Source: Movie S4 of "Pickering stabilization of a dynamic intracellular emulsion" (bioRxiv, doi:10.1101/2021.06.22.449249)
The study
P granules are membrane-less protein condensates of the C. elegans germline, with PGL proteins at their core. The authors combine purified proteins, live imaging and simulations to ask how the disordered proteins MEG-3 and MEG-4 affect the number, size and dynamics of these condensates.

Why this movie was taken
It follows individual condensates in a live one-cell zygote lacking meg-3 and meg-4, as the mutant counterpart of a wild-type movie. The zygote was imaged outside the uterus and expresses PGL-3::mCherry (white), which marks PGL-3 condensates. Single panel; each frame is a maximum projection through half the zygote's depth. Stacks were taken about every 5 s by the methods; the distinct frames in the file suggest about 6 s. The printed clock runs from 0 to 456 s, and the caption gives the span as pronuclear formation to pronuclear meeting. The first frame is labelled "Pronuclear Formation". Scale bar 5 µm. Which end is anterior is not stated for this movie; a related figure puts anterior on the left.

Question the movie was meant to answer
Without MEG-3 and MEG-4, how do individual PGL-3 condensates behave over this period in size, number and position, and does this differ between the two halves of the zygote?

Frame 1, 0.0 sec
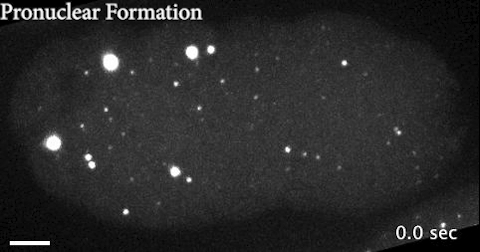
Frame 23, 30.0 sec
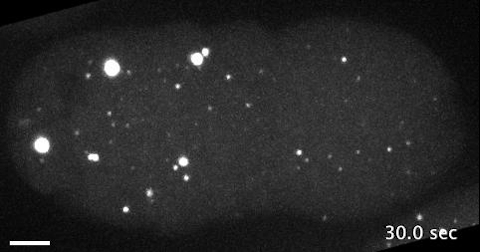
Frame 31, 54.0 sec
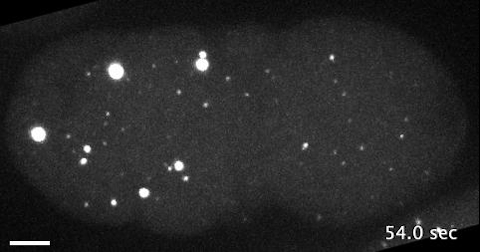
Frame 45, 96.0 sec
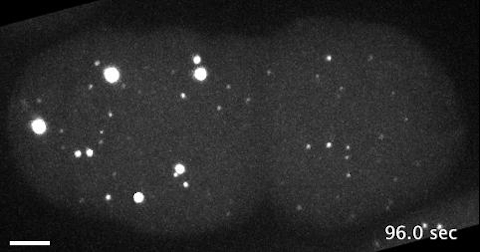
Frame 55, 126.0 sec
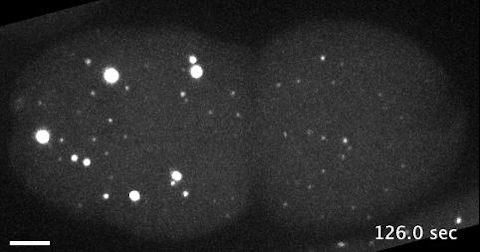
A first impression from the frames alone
PGL-3 droplets stay paired for minutes, turning around each other without fusing. Seen: the mid-sized pair is together at 0 s and is still within about 4 µm at 456 s. It turns, closes to about 0.6 µm or to one apparent spot (174 s), and reopens repeatedly. The flank pair stays within about 2.3 µm for about 200 s before parting. A small satellite emerges beside the opposite-flank large droplet at 6-18 s, shifts around its edge and stays close until about 130 s. Inference: one depth-separated crossing is easy to accept, but three long associations without fusion suggest either shared streaming, with separation in depth, or weak adhesion plus a barrier to coalescence. That barrier would have to exist without MEG-3/4, for example from a viscous or aged PGL phase or another surface layer. The summary treats these only as failed fusions and does not address why the partners remain together.

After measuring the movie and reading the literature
Most lingering droplet neighbours are not stuck together
In one worm egg lacking MEG-3 and MEG-4, two of three droplet pairs that linger without fusing move apart like any other neighbours, while one small droplet stays on one side of a larger one at about touching distance for two minutes and then leaves, which could be brief sticking, trapping or chance.

Depth cannot be tested in this movie, and one test came out against the simple reading, so the conclusion is split. In 2 of the 3 reported associations droplets linger without evidence of sticking; in the third they may stick briefly.

The geometry is largely as described. The mid-sized pair stays within 3.8 µm for 456 s, blends into one spot at 174 s and reopens. The flank pair stays within about 2.4 µm to 216 s and then separates to 13.8 µm. No fusion is seen in the three cases.

For the two pairs, adhesion is not needed. A gap beyond contact is seen in 22 of 25 and 25 of 34 measurable stacks. Their relative displacement after 120 s, 3.3 and 4.7 µm², matches or exceeds that of other bright anterior neighbours, about 3.3 µm², whereas a simulated bond gives 0.84. Neighbours below 4 µm share motion in general (correlation about 0.5), and 10 of 17 other anterior neighbours persist for 200 s. The flank pair's stay remains unusual for free diffusion (5-7%), but it was chosen after the fact from about 23 close pairs.

The satellite behaves differently. From 12 to 132 s it lies 0.68-1.30 µm from its host, median 0.92 µm, near the summed apparent radii, and almost always on one side. Its relative displacement levels off at about 0.4 µm² after 60 s; 16 other close pairs reach 2.5, and free runs selected for staying close reach 0.8-0.9. It then leaves unfused. Contact, a local cage or a chance depth-separated neighbour are all possible. It is a single event, and contact was not seen in depth.

Wild type has lingering neighbours too: 27 of 197 pairs within 1.5 µm for a minute, against 4 of 21 here. Longer persistence is commoner in this mutant anterior, 10 of 17 against 16 of 73, where droplets also move less; genotype and region cannot be separated with one zygote each.

The authors say fusion is infrequent in vivo and leave it out of the model. Fig. 4 and fig. S6 show number, volume, intensity and rate, not pair motion. Earlier wild-type imaging saw granules rest close for seconds and then fuse over tens of seconds (PMC4296509). What is left as new is one candidate two-minute, unfused satellite. Fast 3D tracking of satellites in several zygotes of both genotypes would decide it.

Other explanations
For the satellite only (1 of 3), my rough inference is chance about 45%, adhesion plus a barrier to fusion about 30%, local caging or a common tether about 25%.

Adhesion plus barrier. For: confined, one-sided position near contact distance for about 120 s, then departure unfused. A second small droplet stays 0.72-0.98 µm from the smaller flank droplet over 222-294 s before drifting to 1.37 µm by 354 s (found after the fact, dim). Against: gaps up to about 0.4 µm; chosen from about 23 close anterior pairs; no depth.

Caging or shared tether. For: the same confinement and the general shared motion of neighbours. Against: no cytoskeletal marker; not testable here.

Chance with depth offset. For: it hides and reappears, as something passing above or below would; post hoc choice. Against: displacement lower than in control pairs and in selected free runs. A full 3D free model with the detection floor was not run.

Bond for pairs A and B (about 10%). Against: both move like unpaired neighbours.

Budding from the host: not supported; the satellite also hides and reappears, but an origin before 6 s cannot be excluded.

Tracking or duplicate frames: duplicates removed; identity in merged frames is unresolved.

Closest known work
Nearest: PMC4296509 (passages read), Wang et al., eLife 2014. Live wild-type zygotes: granules 'remained close to each other for several seconds before initiating fusion'; fusion took tens of seconds, 25 s in the example. Same: droplets rest close. Differs: wild type, light sheet, fusion follows. Left as new: one satellite near contact for about two minutes and leaving unfused without MEG-3/4, if it is contact.

PMC8758715 (passages read): commentary on the source work; P granules refrain from coalescing; MEG-3 lowers surface tension without changing viscosity. No pair motion.

PMC5262379 and PMC8238508 (passages read): assembly; no pair motion in the passages returned.

PMC11788481, PMC8924231 (abstract openings only): simulated arrested coalescence and maturation. PMC8613291 (abstract opening only): chromatin retards nucleolar coalescence.

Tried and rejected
- My first conclusion, that all three associations are ordinary, was narrowed to 2 of 3 after the satellite's relative-motion test.
- The first satellite search limited direction and could force confinement; refitted with no direction limit, same result. Below about 0.65 µm the satellite cannot be separated from its host.
- The automatic satellite track followed a different dim particle before about 96 s. Its 0.99 displacement correlation rests on two overlapping values and is not used.
- First scripts failed and were replaced.
- First wild-type tables included the printed clock; redone.
- Against 'same in wild type': 200 s persistence is higher in the mutant anterior (10 of 17) than in wild type (16 of 73). Wild-type and mutant-posterior droplets also move more (120 s relative displacement about 14 and 15 µm² at 2-3 µm, against 3.3-3.6), so mobility or region may explain it; genotype cannot be separated from position.
- Close windows: the satellite's tracked spread was low but not lowest.
- Pair B's opening at 216-222 s is not a whole-field jump; single event, not pursued.
- Windows overlap, so no p-values.

